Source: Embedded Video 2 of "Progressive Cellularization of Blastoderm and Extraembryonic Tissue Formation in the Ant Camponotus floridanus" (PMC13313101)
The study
The authors film living ant eggs to study how the blastoderm forms from a syncytium and how the extraembryonic tissues (amnion, serosa, trophocytes) arise. Earlier work showed that the embryo forms anterior-ventrally and that bacteria occupy the posterior pole.

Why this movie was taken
It belongs to the description of early blastoderm development. An egg was injected with LifeAct-mCherry protein while syncytial; no other treatment is stated. The single greyscale channel reports F-actin, including cortical actin and cell outlines. One panel, labelled lateral view; anterior is probably left and dorsal up, as in the paper's figures. Leica SP8 confocal, 20X objective, 30-40 sections at 2 µm steps, about 20°C. Ten frames, clock 00:00 to 01:30, read as hours:minutes (the stated interval is 10 min). No scale bar.

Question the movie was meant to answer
Does the cortical actin pattern change over this period, and if cell outlines appear, where and when?

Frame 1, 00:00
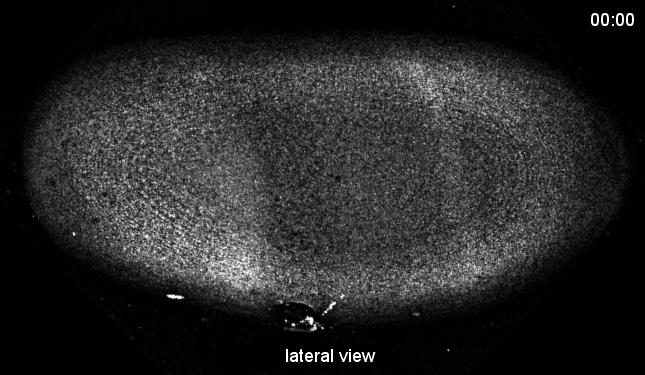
The ant egg, on the side visible here, is still one large cell in which nuclei divide in a shared, yolk-filled cytoplasm. As in other insects, the nuclei are expected to reach the surface, where actin beneath the plasma membrane organises into caps over them and then lines the furrows that fold in between them, turning the syncytium into a cellular blastoderm. In this species the embryo forms anterior-ventrally, while bacteria occupy the posterior pole, so the surface need not behave uniformly. The injected LifeAct-mCherry binds F-actin, so the movie asks whether cortical actin reorganises into cell outlines, and where that begins.

At this moment the cortex has no resolvable network of cell borders. LifeAct signal is finely granular over the whole egg, which fits a syncytial cortex with diffuse or punctate actin, though unbound probe and detector noise contribute. The probe has spread to both ends. The anterior and posterior thirds are about equally bright and flank a dimmer middle; only a patch on the ventral side, where the anterior region meets that middle, stands out. The embryo-forming surface therefore has no general excess of signal and no texture of its own yet. Whether the dim middle holds less cortical actin or simply less probe-bearing cytoplasm cannot be told. The concentric banding probably comes from stacking optical sections across a curved surface.

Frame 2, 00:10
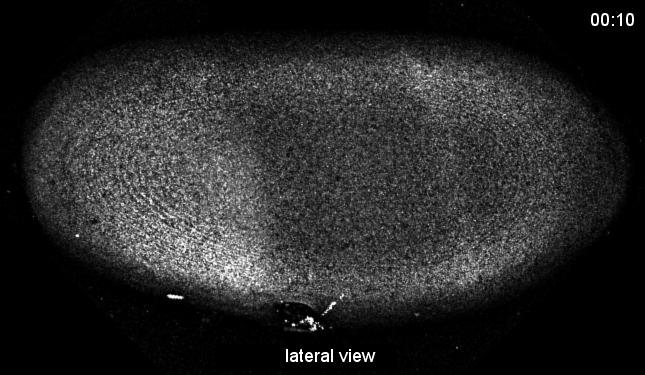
The anterior egg surface is already gaining LifeAct signal, by about an eighth in these ten minutes, while the middle and posterior half lose about a twentieth. Opposite changes in one egg cannot come from a uniform change in detection, so probe, F-actin or both are being redistributed toward the end where the embryo will form. The gain covers the flank as well as the ventral side and is strongest ventrally. It could be actin assembling at the cortex, or cytoplasm carrying unbound probe to the surface ahead of or around arriving nuclei.

The cortex stays syncytial in appearance: F-actin has not gathered into closed outlines, caps or rings anywhere on the visible surface, so there is no sign yet of furrows separating the nuclei. Grains in the brighter region fall along short parallel arcs that follow the egg's curvature, as expected from stacked optical sections. Nuclei are unlabelled, so they may be dividing or moving beneath the surface without a trace in this channel.

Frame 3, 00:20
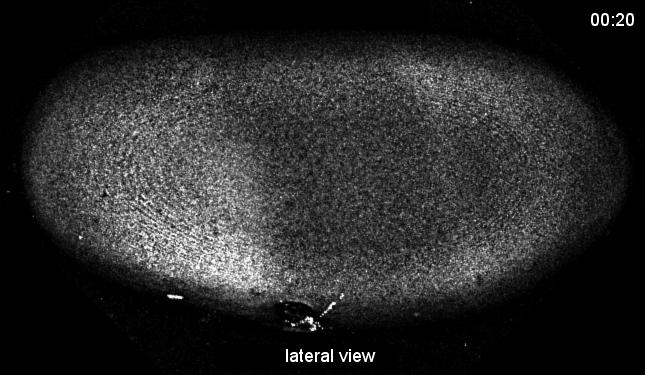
The anterior egg surface gains LifeAct signal at nearly the same pace for a second interval, by about a tenth, while the middle dims slightly and the posterior half hardly changes. A sustained, regional rise makes random fluctuation unlikely. The cortex there may be assembling more F-actin where the embryo will form, perhaps as nuclei and their surrounding cytoplasm approach the surface. Cytoplasm carrying unbound probe into this region, or a slight shift of the egg surface relative to the optical sections, would also brighten it, and this channel cannot separate these.

The egg still shows no cell outlines: the brighter region contains grains and more distinct parallel striations, not closed rings or a polygonal mesh. Those striations follow the egg's curvature, so I still attribute them mainly to stacked sections rather than actin cables. If furrows are starting between nuclei, they are not yet resolvable, and a growing regional difference in signal is the only change so far.

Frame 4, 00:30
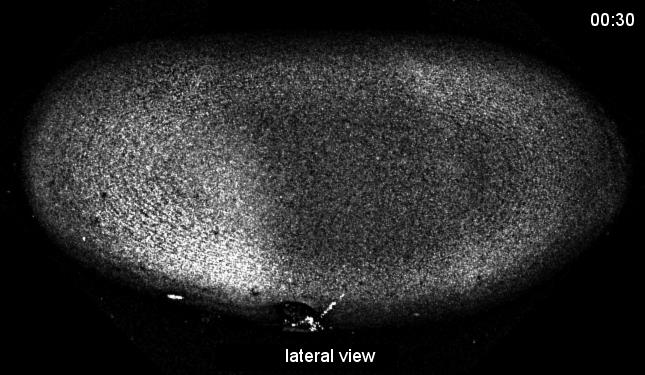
The anterior cortex keeps accumulating LifeAct signal for a third interval, though more slowly, and now has a clear boundary against the dim middle of the egg. Since 00:00 the anterior region has gained about a third, while the posterior half ends where it began and the middle is slightly dimmer. A sustained, local rise fits F-actin building up where the embryo will form, although cytoplasm carrying unbound probe toward this side would also brighten it. The brightest signal is the ventral patch beside the dim middle, which has grown with the rest.

Texture has barely changed by comparison. Grains and short striations are easier to see because the region is brighter, but relative to that brightness they are hardly stronger than at 00:20; they have no regular spacing and cannot be traced as rings. Enrichment is therefore running ahead of any patterning. The few larger dark spots may be yolk or other inclusions excluding the probe.

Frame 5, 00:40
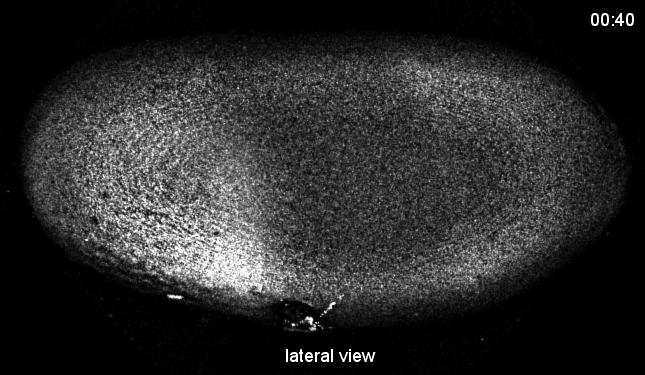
The anterior-ventral cortex starts to pattern its F-actin as the general rise in LifeAct signal levels off. Along the ventral margin, smooth at 00:30, the egg surface now carries wavy, broken bright segments in rows, with a repeat of about 2% of the egg's length that was absent before. Farther up, grains join into coarser streaks and dark gaps. Actin is probably gathering around or between nuclei that have arrived beneath the membrane, although nuclei are unlabelled. Some streaks on the flank still follow the egg's contour and may come from stacked sections, but sectioning alone would not make the margin uneven. No outline is closed.

Across the anterior region as a whole, signal now changes by only a percent or two: it still rises in the ventral patch beside the dim middle and toward the anterior tip, but falls in places on the lower flank between them. The cortex is therefore redistributing signal within the embryo-forming region rather than brightening everywhere. The larger dark inclusions hold their positions, so sideways drift does not explain this. The middle and most of the posterior half remain granular.

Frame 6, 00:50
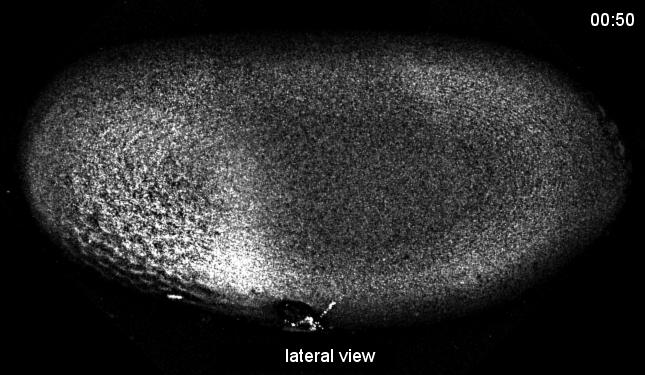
The anterior-ventral cortex is reorganising its F-actin into a coarse, cell-scale mesh. Bright LifeAct segments surround dark gaps larger than the grain at 00:40, and along the ventral margin the uneven rows have become scalloped and overlapping, like a lattice of compartments seen edge-on. Stacked sections would give smooth arcs, not scallops. Actin is probably either capping small surface bulges over nuclei or lining the folds between them; this oblique view and unlabelled nuclei leave both open. Few compartments can be traced as closed rings, and whether they are sealed off from the yolk below cannot be judged.

Mean signal drops slightly where the mesh forms, because dark gaps open, but still rises in the brightest patch, at the posterior edge of this region, which keeps its fine grain. Strong signal and patterning are therefore separable, and that patch may hold actin or unbound probe not yet organised.

The posterior pole changes too: two or three small, bright bulges now stand along the dorsal part of its rim, which was nearly smooth before. They appear far from the anterior pattern, across a surface that stays granular, so the pole probably has its own group of nuclei or cells.

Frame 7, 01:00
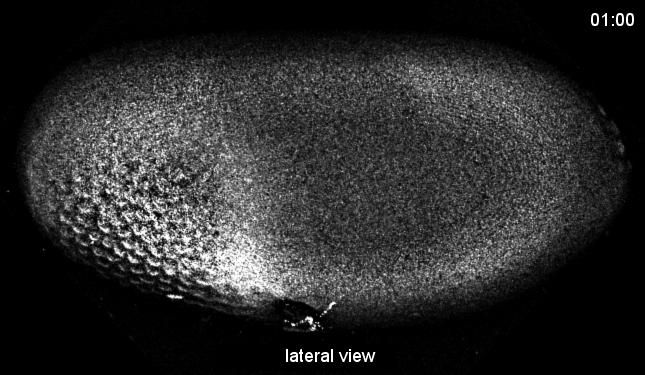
The anterior-ventral cortex has resolved its coarse mesh into a regular array of similar-sized, cell-scale units within ten minutes. LifeAct marks many of them as crescents bowed toward the ventral margin, in staggered rows with dark gaps between. The repeat strongly supports real cortical patterning, probably one unit per nucleus, though nuclei are unlabelled. The crescents favour actin caps on bulging surface domes seen obliquely, with the gaps as clefts, but actin along furrow walls could look similar. Most outlines are still open, so complete cells are not shown.

Order is clearest near the ventral margin and becomes more irregular up the flank, which may reflect progress from ventral to dorsal or simply viewing angle. The bright patch at the posterior edge stays mostly fine-grained, and the middle of the egg shows no units. At the posterior rim the bulges seen at 00:50 persist in place, sharper and joined by another. Lasting through two frames makes them a real structure at the pole, but edge-on they cannot be read as closed cells.

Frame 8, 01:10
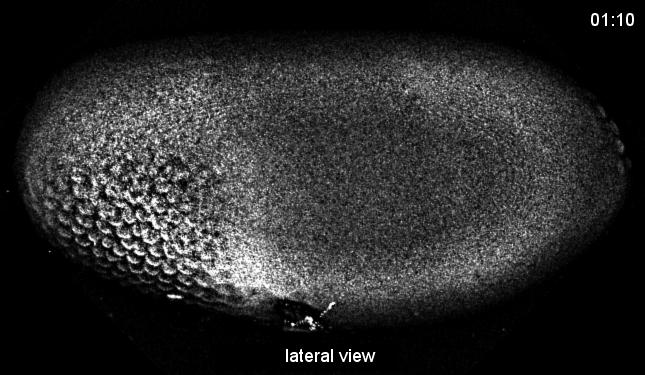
The anterior-ventral cortex is dividing into discrete, rounded units, and the patterned area is spreading. Many crescents have filled out into domes with a strong ventral rim, a weaker granular interior and dark clefts between neighbours. LifeAct signal across the unit faces, with dark gaps around them, favours actin-rich surface bulges over furrow-lining actin alone. Each bulge probably sits over one nucleus, with the membrane dipping between them, but depth and basal closure remain unseen, so these could be syncytial buds or forming cells.

Units are now recognisable farther up the flank, where 01:00 showed only irregular mottling, and at the anterior edge of the bright patch, which has dimmed and shrunk as its fine grain gives way to pattern. That supports progressive ventral-to-dorsal and posterior spread, not viewing angle alone. Ahead of the units, the anterior-dorsal surface gains fine-grained signal by about an eighth while the patterned area loses some, so enrichment also seems to be moving dorsally. The row of about four bulges at the posterior rim persists, while the middle of the egg remains without outlines.

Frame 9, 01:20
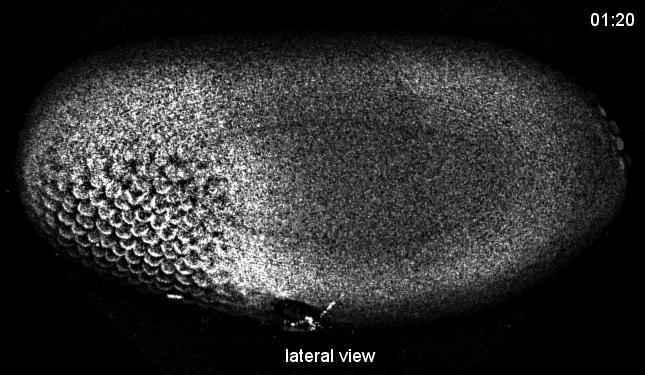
The anterior-ventral cortex is concentrating F-actin at the borders of its units. Ventral domes that had granular faces at 01:10 now have thinner, sharper LifeAct rims around darker interiors, and several rims run most of the way round. Actin is probably moving from the surface caps to the edges where membrane folds in, so my 01:10 preference for actin-rich bulges now needs a stronger border component. Unit number and spacing are unchanged in the ventral array, giving no sign of a division round, and basal closure remains unseen.

The pattern advances by roughly a row or two up the flank and posteriorly. The larger change is ahead of it: fine-grained signal jumps by about a quarter over the anterior-dorsal flank and along a broad band beside the dim middle, while the ventral rows do not brighten. The bright zone is therefore moving outward from the patterned area. Enrichment precedes patterning here as it did ventrally, probably as cytoplasm and nuclei spread beneath the cortex, although incoming unbound probe could contribute. The posterior rim's small bulges are more distinct, while the middle still lacks outlines.

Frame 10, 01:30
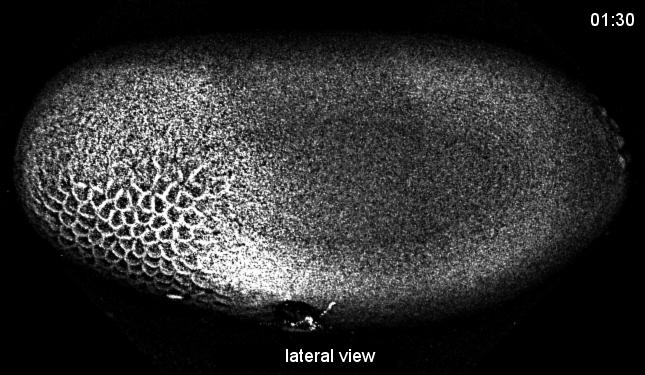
The anterior-ventral cortex has joined its separate domes into a continuous polygonal network. The dark clefts between units have gone, neighbours now share a single strong LifeAct border, and many outlines close around dark interiors. The domes have probably widened or flattened until their sides met, with F-actin shifting from caps to the furrows between them. The number of units in the ventral array is the same as at 01:20 and their spacing, about 2% of egg length, is little changed, so remodelling explains this better than division.

Up the flank, shared borders break into open segments and then grain. Some domes and clefts seen there at 01:20 are no longer distinct, so the steady advance I described does not hold in this interval; those units may be flattening before their borders form. The fine-grained patch at the posterior edge of the network brightens by nearly a fifth and extends posteriorly along the ventral side. The middle lacks outlines, and the posterior rim keeps its small bulges.

On the broad surface seen here, cell outlines therefore appear first anterior-ventrally, clearly by 01:30. In syncytial *Drosophila* embryos, actin caps sit on bulges over interphase nuclei, expand until they meet, and give way to furrows that are transient in each division cycle (PMC12839969). This network could be the same kind of stage, so completed cellularisation is not shown.

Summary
The early ant egg is a syncytium: nuclei share one yolk-filled cytoplasm, and cortical actin must reorganise beneath the plasma membrane before cells can form. LifeAct shows this remodelling beginning regionally. From 00:00 to 00:30 the cortex stays granular, but the anterior region, where the embryo is known to form, gains about a third in signal while the rest does not, probably through F-actin accumulation, although arriving cytoplasm with unbound probe could contribute. At 00:40 the rise levels off and uneven rows appear at the anterior-ventral margin. They become a coarse mesh at 00:50, staggered crescents at 01:00 and rounded domes at 01:10. Actin then concentrates at dome borders (01:20), and neighbours join into a polygonal network by 01:30. Each unit probably surrounds one nucleus, with actin shifting from caps to infolding membrane, but nuclei and depth are unseen. The pattern reaches up the flank, though not steadily: some units there lose distinctness at 01:30. The middle of the egg does not pattern in this film, while the posterior rim carries a few small bulges from 00:50.

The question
Cortical actin clearly changes. It goes from grain without outlines (00:00–00:30) to first uneven rows (00:40), a mesh (00:50), domes (01:10) and a network of shared borders (01:30). On the broad lateral surface, outlines appear first anterior-ventrally: partial at 00:50–01:00, rimming individual units at 01:20, and continuous, often closed, at 01:30. They grade into open segments up the flank and are absent from the middle. Two limits come from the paper's other films. The continuation of this egg shows the network blurring at about 02:00–02:10, then domes that are smaller and more closely packed by 02:20–02:30, so the 01:30 outlines look like a transient stage, probably followed by division, rather than finished cells. A dorsal-view film on the same clock, perhaps of another egg, shows a small cluster of outlined, cell-like bodies at the posterior pole already at 00:00, so the anterior-ventral outlines may not be the first in the whole egg. Basal closure is unseen here.

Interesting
1. A bright, fine-grained zone precedes and borders the patterned area: ventrally before 00:40, then over the anterior-dorsal flank and beside the middle at 01:10–01:20. It could be actin or cytoplasm gathering before units form. The zone is clear, its cause uncertain. Co-injecting an inert fluorescent protein and labelling nuclei would separate bound F-actin from probe-rich cytoplasm.

2. Domes separated by clefts become a shared-border network within about 20 minutes (01:10–01:30), with no change in unit number. In syncytial *Drosophila* embryos, interphase caps similarly expand, meet and give way to furrows as mitosis proceeds (PMC12839969), and the finer domes that follow in this egg's continuation fit such a cycle. I am confident of the transition, less of its link to mitosis. Faster imaging with membrane and nuclear markers, plus optical cross-sections, would test it.

3. Small bulges stand at the dorsal part of the posterior rim from 00:50 while the intervening surface stays unpatterned. They probably are the edge of the posterior cluster seen in the dorsal-view film, whose outlines also sharpen at about 00:40–00:50. These could be germ-cell precursors or cells associated with the bacteria. Confidence in their identity is low. A posterior view with nuclear, Vasa and bacterial labels would distinguish these.

